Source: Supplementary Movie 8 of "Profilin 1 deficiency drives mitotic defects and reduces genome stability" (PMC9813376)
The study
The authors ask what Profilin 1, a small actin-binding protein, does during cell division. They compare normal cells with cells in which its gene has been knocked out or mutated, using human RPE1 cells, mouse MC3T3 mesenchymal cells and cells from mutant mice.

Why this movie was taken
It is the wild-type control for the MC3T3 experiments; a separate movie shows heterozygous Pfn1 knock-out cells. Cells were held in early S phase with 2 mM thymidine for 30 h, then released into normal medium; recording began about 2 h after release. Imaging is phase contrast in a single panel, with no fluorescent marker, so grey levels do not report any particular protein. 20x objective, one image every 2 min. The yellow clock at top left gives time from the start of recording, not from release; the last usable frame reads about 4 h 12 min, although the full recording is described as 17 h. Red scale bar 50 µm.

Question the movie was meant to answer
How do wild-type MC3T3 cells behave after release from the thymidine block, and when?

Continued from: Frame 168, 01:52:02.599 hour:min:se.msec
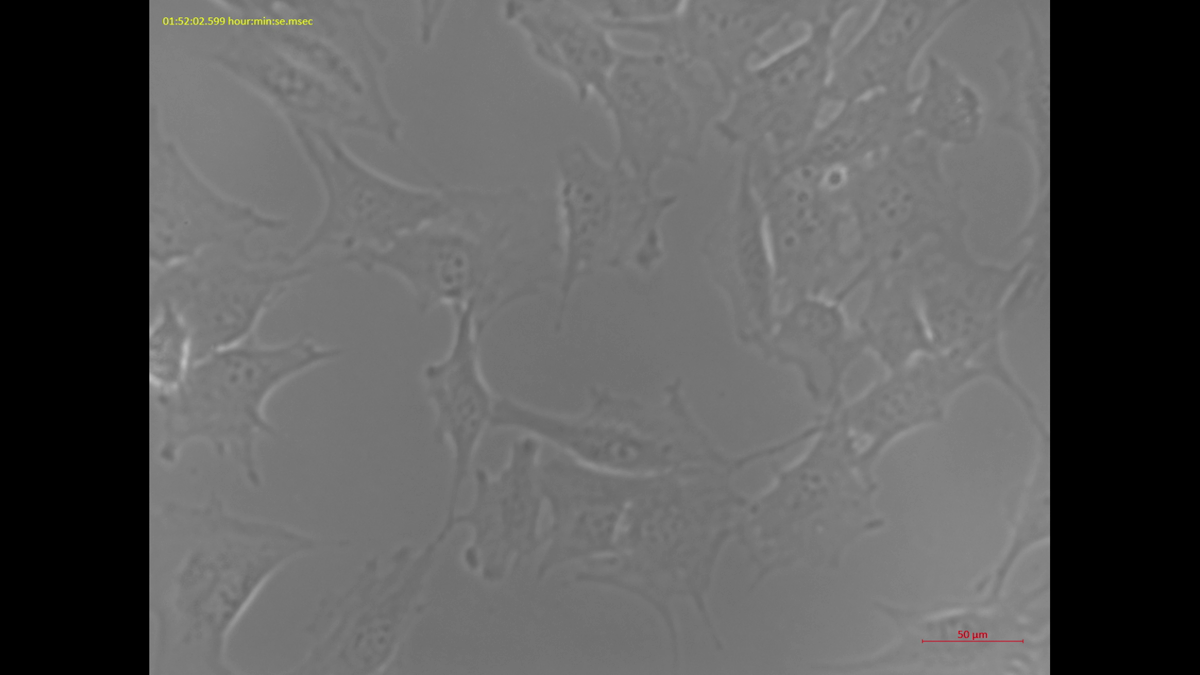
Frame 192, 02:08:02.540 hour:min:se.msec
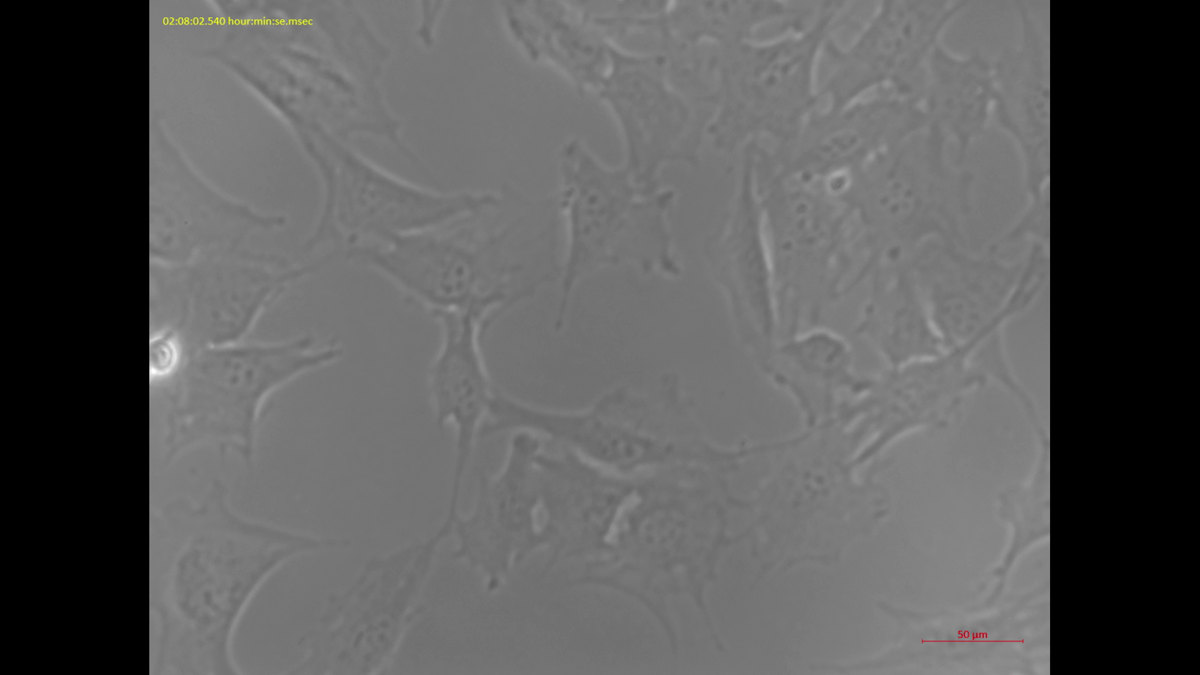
The cell at the edge of the field has rounded up and is probably beginning to cleave, about 4.1 h after release. Until 124 min it kept a bright, straight-sided outline with sharp corners, as if cortical tension were pulling against a few remaining adhesions. By 126 min the corners had let go and the visible outline was smooth and convex. Within the next 2 min the outline drew in where the cell meets the field edge, from about 20 to 15 µm across, leaving a compact, strongly refractile lobe. Inside it lies a small, ringed oval body like the chromosome masses of the first daughters at 18 min. Slow contraction, release of the last corners and then rapid narrowing fit mitotic rounding followed by a furrow just out of view, and no blebs are evident. Because the rest of the cell is hidden, simple rounding or detachment remains possible; a neck between two bodies would decide.

The lens between the earlier daughters persists with no clear change in size, as expected of a cell-free gap held between spread margins. The more exposed daughter has drawn its ruffling foot into a narrower point. A bright seam has lengthened between its sister and the flat neighbour, suggesting a raised contact or opening gap. The remaining cells stay spread, so there is still no synchronous wave.

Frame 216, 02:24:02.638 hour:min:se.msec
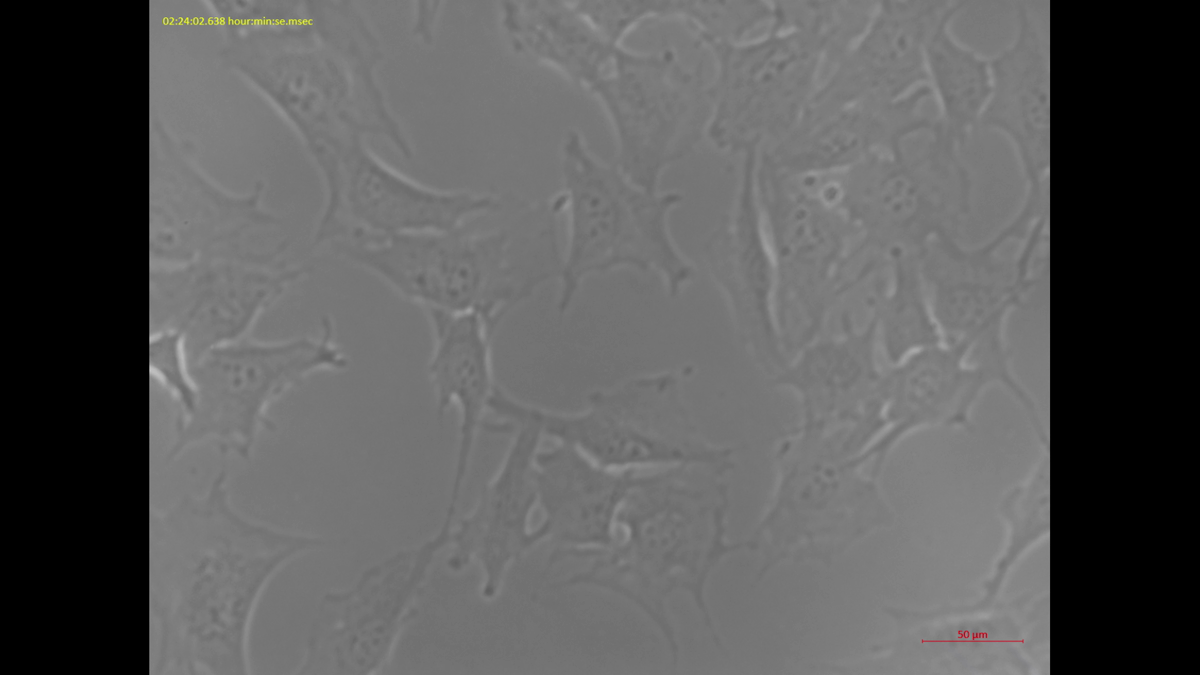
The rounded cell at the edge of the field has probably divided, and the daughter in view is respreading. By 132 min the visible sphere had moved further into view, and behind it the outline pinched to a neck only 6-9 µm across, beyond which bright margins flare out again, as between the first daughters at 22 to 26 min. The sphere, about 20 µm across, still held a compact oval mass, probably chromatin. It put out a process by 136 min and was flattened and angular by 144 min, some 16 min after the outline began to narrow, close to the first pair's pace. A detached or transiently contracted cell would not readily form such a neck, but the sister lies almost wholly out of view, so the division is probable rather than proven.

The more exposed earlier daughter has narrowed into a strip stretched between its dark foot and the neighbour bordering the open space, the formerly flat, ruffling cell that has itself become spindle-shaped. The lens beside the daughter persists with a more angular outline, perhaps held open by tension. The seam between its sister and the adjoining flat cell has curled into a hook, probably a folding margin.

The spindle-shaped neighbour's process toward the dense cluster has shortened, and a gap has opened between the flat cells below. These are interphase rearrangements, with no mitotic wave about 4.4 h after release.

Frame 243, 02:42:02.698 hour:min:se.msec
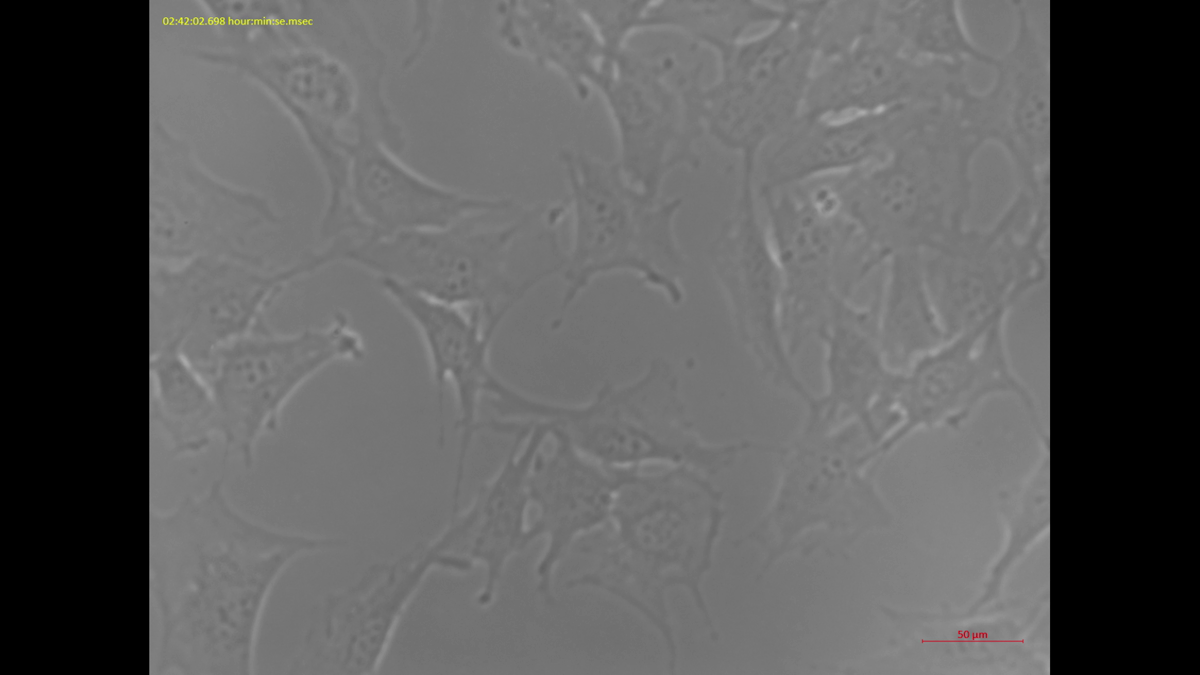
The cells are still migrating and remodelling in interphase, and no visible cell divides about 4.7 h after release. At the field edge, the daughter left in view lost most of its refractility by about 150 min and now lies flat against its neighbour behind a bright seam. Nucleolus-like spots are visible in it from about 158 min and a dark-rimmed lamella spreads along the neighbour's lower side, so it has returned to interphase; its presumed sister remains out of view.

The clearest change is a shift in polarity. The narrow cell beneath the upper chain pushed out a new process along its neighbour's border: a dark tip appeared by 156 min and had become a long taper by 162 min, while its opposite, trailing process thinned. Actin assembly probably drives the new front as tension and adhesion turnover weaken the old one.

The compact daughter of the first pair put a dark-tipped foot into the gap below, and the hook beside it collapsed to a small bright spot, consistent with a transient fold. Its sister extended a sideways process, while the lens persists. At the dense cluster's upper margin, a cell released its lower anchorage and withdrew toward the field edge, without clear rounding.

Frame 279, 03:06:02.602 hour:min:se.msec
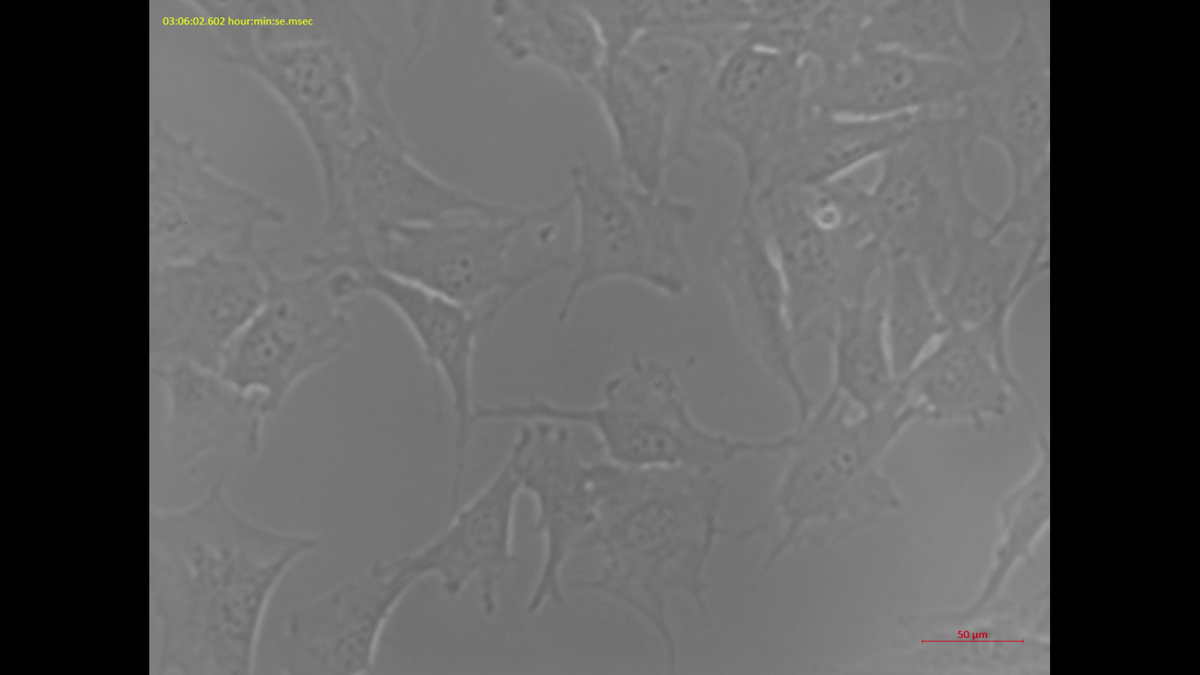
The first two daughters are beginning to part, almost 3 h after their anaphase onset. The lens between them lengthened from about 178 min and by 186 min had become a cleft open to the free space below, confirming a cell-free gap. The more exposed daughter has shifted outward and drawn back its upper end, while its sister has pushed a dark, ruffling edge toward the spindle-shaped neighbour. They still meet at the top of the cleft, so opposing migratory traction is probably peeling them apart from one end; abscission remains unresolved.

The spindle-shaped neighbour is repolarising: by 182 to 186 min it had raised a lobed, ruffling front into open space, while its side process narrowed to a strand, probably under tension. The narrow cell beneath the upper chain kept extending its new front, showing that its polarity persists. The flat neighbour of the field-edge daughter has broadened its ruffled tip into a lamella, while that daughter stays spread beside it.

No cell visibly rounds or divides about 5.1 h after release.

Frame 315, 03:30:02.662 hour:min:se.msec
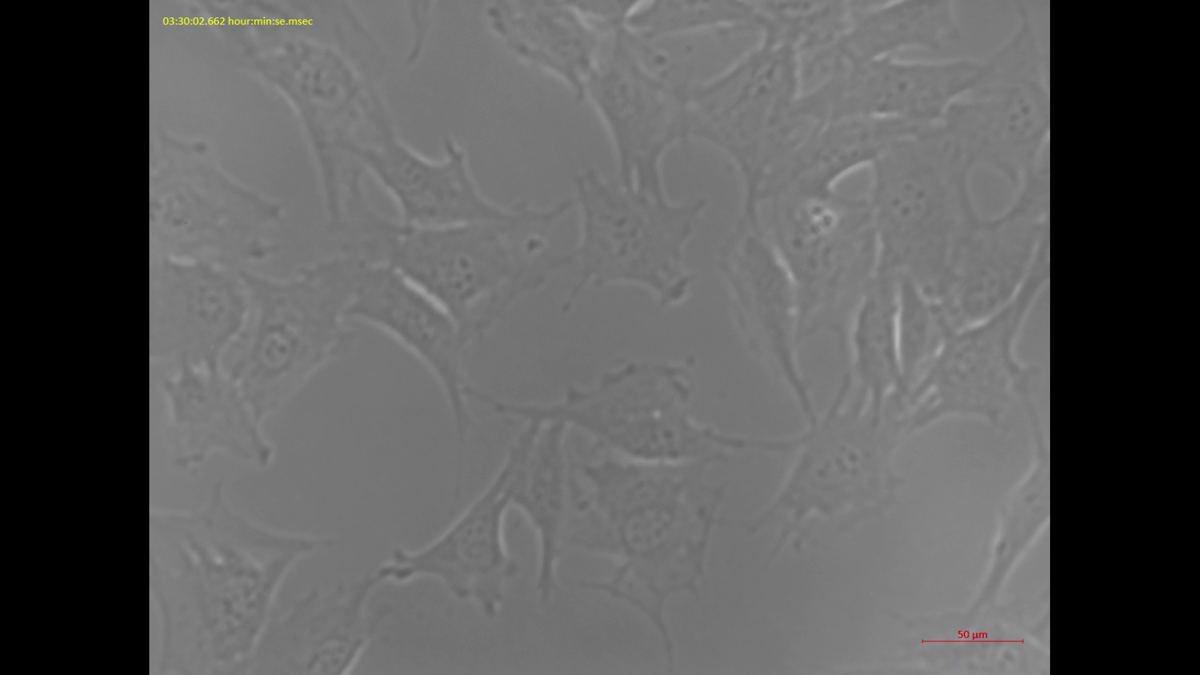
The cells are still moving and reshaping in interphase, and none visibly rounds or divides about 5.5 h after release. The first two daughters have not completed their parting: the cleft stays open below, but its closed end has receded by about 9 µm since 186 min, so they have regained some contact along their upper flanks. Steady peeling is therefore not supported. The inner daughter kept dark ruffles at its upper edge until about 208 min, lost them by 210 min and has narrowed into a strip, and both daughters now taper up to the spindle-shaped neighbour's process. They are probably held by shared contacts and stretched by traction, while the outer daughter's side process has formed a dark, ruffling foot.

The spindle-shaped neighbour broadened its front, showing sustained polarity. In the upper chain, a cell raised a spiky free edge as a gap opened behind it, probably from protrusion and contraction together.

In the dense cluster, some refractile seams thinned, as expected of flattening margins. A ring-shaped body beside a nucleus became several small ones, possibly vacuoles or adhering debris. At the field edge near the second pair, folded margins flattened.

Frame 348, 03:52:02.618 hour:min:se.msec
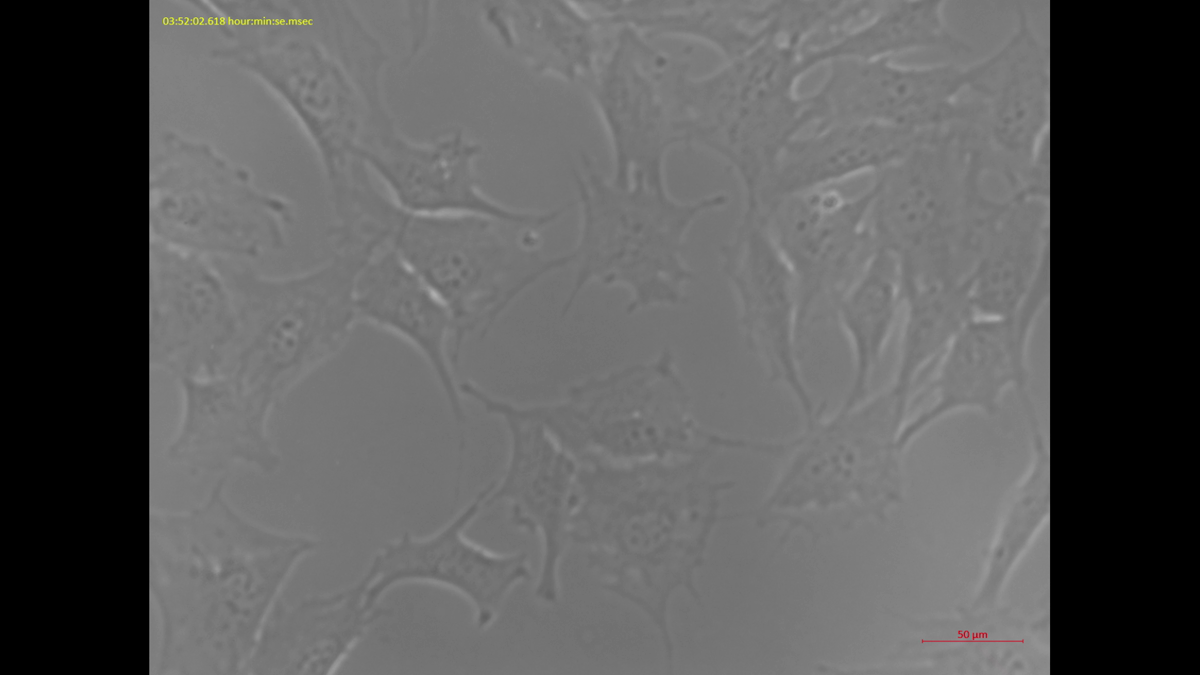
The first two daughters are resuming their separation, almost 3 h 40 min after anaphase onset. The outer daughter's upper contact slipped down its sister's flank through about 220 min, then the cleft opened rapidly by 224 to 228 min. At 232 min the body lies lower, joined by only a narrow strand to the inner daughter, which has widened at its top and kept a dark-tipped foot below. The stall was therefore a pause in peeling, probably ended by traction overcoming shared adhesions. The strand is more likely a stretched adhesive process than the cytokinetic bridge, but abscission remains unresolved.

In the dense cluster, a thin seam opened into a long gap from about 216 to 220 min as a curved bright margin nearby collapsed to a short bar, suggesting linked tension release. The round gap near its outer side is shrinking as margins spread. The small bodies again look like one ring, so their earlier splitting may reflect movement or focus.

No visible cell rounds or divides about 5.9 h after release.

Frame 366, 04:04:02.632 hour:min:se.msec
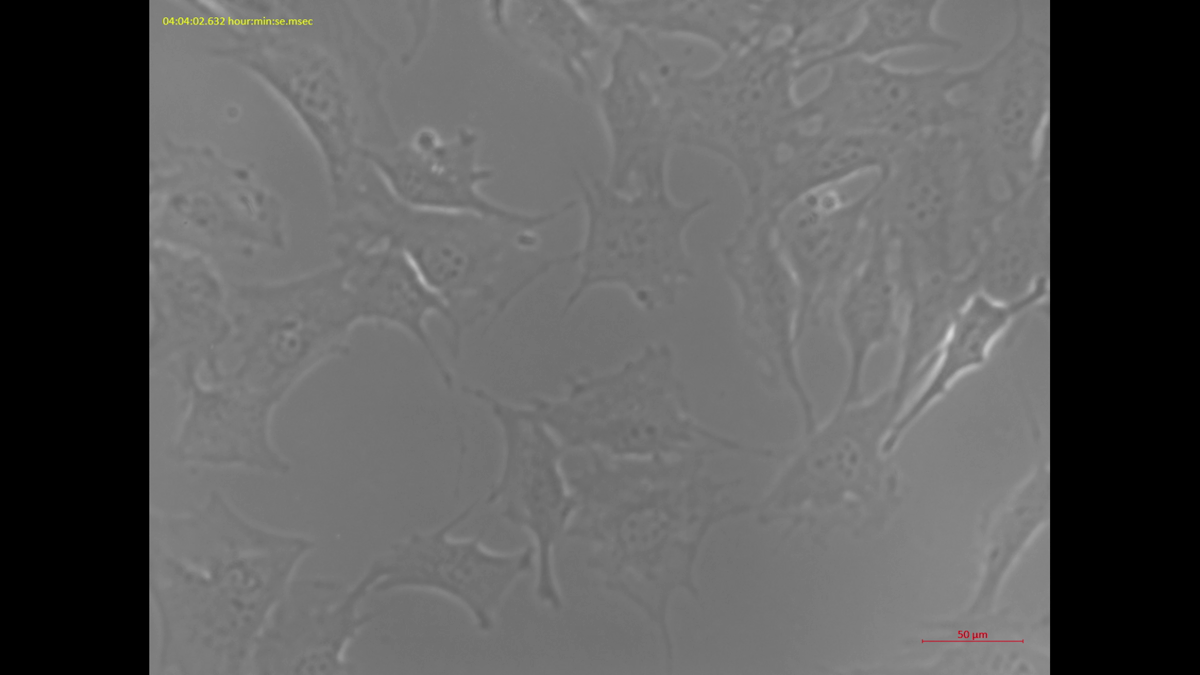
A spread cell at the outer edge of the dense cluster is contracting, making it the third mitotic candidate, about 6.1 h after release. Its free edge straightened between 234 and 236 min as its lateral anchorage gave way; its body then narrowed for 8 min into a refractile spindle with scalloped sides, held by processes at both ends. Cortical actomyosin is probably pulling against the remaining adhesions. The shape resembles the first divider's before it rounded, but recoil after losing an anchor would look similar. Dark granules remain inside and no chromosome plate is resolved, so full rounding or respreading should decide.

The first daughters remain linked by a thin strand, but the outer one has swung its side foot against its sister's stalk, so separated edges can touch again. In the upper chain, the spiky cell's free edge now carries small round bodies, possibly blebs or curled ruffles. The central cell, the daughters' ruffling neighbour and the others remain spread, so there is still no synchronous wave.

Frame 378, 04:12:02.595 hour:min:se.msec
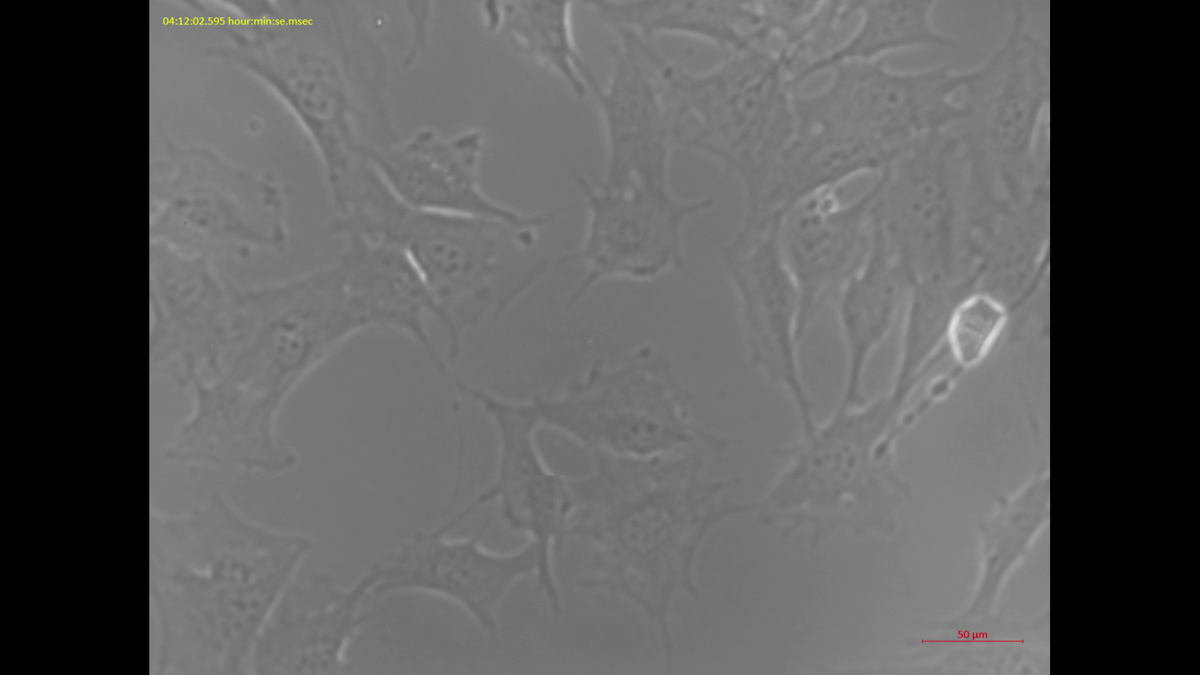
The third candidate is now probably entering mitosis, about 6.2 h after release. It changed little until 246 min, then its upper process thinned and its scalloped sides straightened. By 250 min the body had drawn up into a compact, strongly refractile polygon. The lower process stayed attached but became a string of beads, as expected when cytoplasm drains from a stretched tether and tension pearls the membrane. A faint band now crosses the interior where dark granules lay, possibly chromosomes aligning. Passive recoil is less likely, but neither a plate nor division is confirmed, and the usable frames end here. The timing could fit the first of the released cells reaching mitosis.

Between 250 and 252 min a cell-free gap opened between the inner daughter and its ruffling neighbour, where a thin, bright crescent had lain, so a contact under tension probably gave way. Its lower end cannot be judged because the lower part of the last frame still shows the 250 min image. The spiky cell lost its small round bodies by 246 min, consistent with brief blebs or ruffles, while the central cell has drawn its lower margin into a ruffled edge. Most cells remain in interphase.

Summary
MC3T3 cells crawl by balancing actin-driven protrusion and adhesion against actomyosin tension. To divide, they loosen adhesions, round up, cleave and respread. One cell, already refractile at recording start, rounded by 12 min with a probable metaphase plate. Anaphase began at about 12–14 min, the furrow cut deeply by 18 min and both daughters had largely flattened by 30 min. They stayed side by side until a cleft between them opened at 186 min, and only a narrow strand visibly joined them at 232 min. Abscission was never resolved.

A cell at the field edge contracted from 108–112 min, lost its last corners by 126 min and probably cleaved at about 126–132 min, when its outline pinched to a neck at the edge of view; the visible daughter had respread by 144 min. A third contracted from 234–236 min and was a compact, tethered polygon by 250 min, probably entering mitosis. The other cells stayed in interphase, ruffling, repolarising and remodelling contacts. Profilin 1 probably supplies actin for much of this, but the movie does not test that.

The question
Partly. After release, most wild-type cells kept migrating in interphase through 252 min, about 6.2 h after release, with no synchronous mitotic wave. One division is clear (0–30 min, about 2–2.5 h after release): rounding, cleavage and respreading took under half an hour from the start of recording, though rounding began earlier. A second is probable (108–144 min, about 3.8–4.4 h after release), taking about 35 min from first contraction to respreading, with its sister out of view. Such early dividers fit a single block, which also traps cells throughout S phase (PMC8509769). The third candidate (234–252 min) may mark the first of the main group reaching mitosis, but its division is not shown. The authors' description of the full recording places most mitoses at 4–6 h of recording and says almost all cells divided; these frames end as that window opens. Typical division duration and failure rate would need the remaining roughly 13 h and more cells.

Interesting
1. The daughter on the side of the last tether respread first, by 24–26 min, and its sister caught up by 30 min. Retained adhesions may speed spreading, as other cells respread along retraction fibres (PMC7614879). Confidence is low from one pair; imaging paxillin and membrane in many divisions, or cutting tethers by laser, would test it.

2. The daughters separated in stages: a cleft at 186 min, whose closed end receded about 9 µm by 210 min, then rapid opening at 224–228 min. The stepwise, partly reversible parting is clear; its cause, probably traction against shared contacts, is moderately likely. A persistent cytokinetic bridge could also hold them. Labelling cadherin, tubulin and a midbody marker, with traction microscopy, would distinguish these.

3. The third candidate's lower process became beaded by 250 min. Membrane tension may pearl a tether as cytoplasm drains, although local actin loss or stress could do the same. I am confident of the beading but not its cause. Labelling membrane, F-actin and chromosomes, and altering myosin activity, would help, as would comparison with Pfn1-deficient cells.

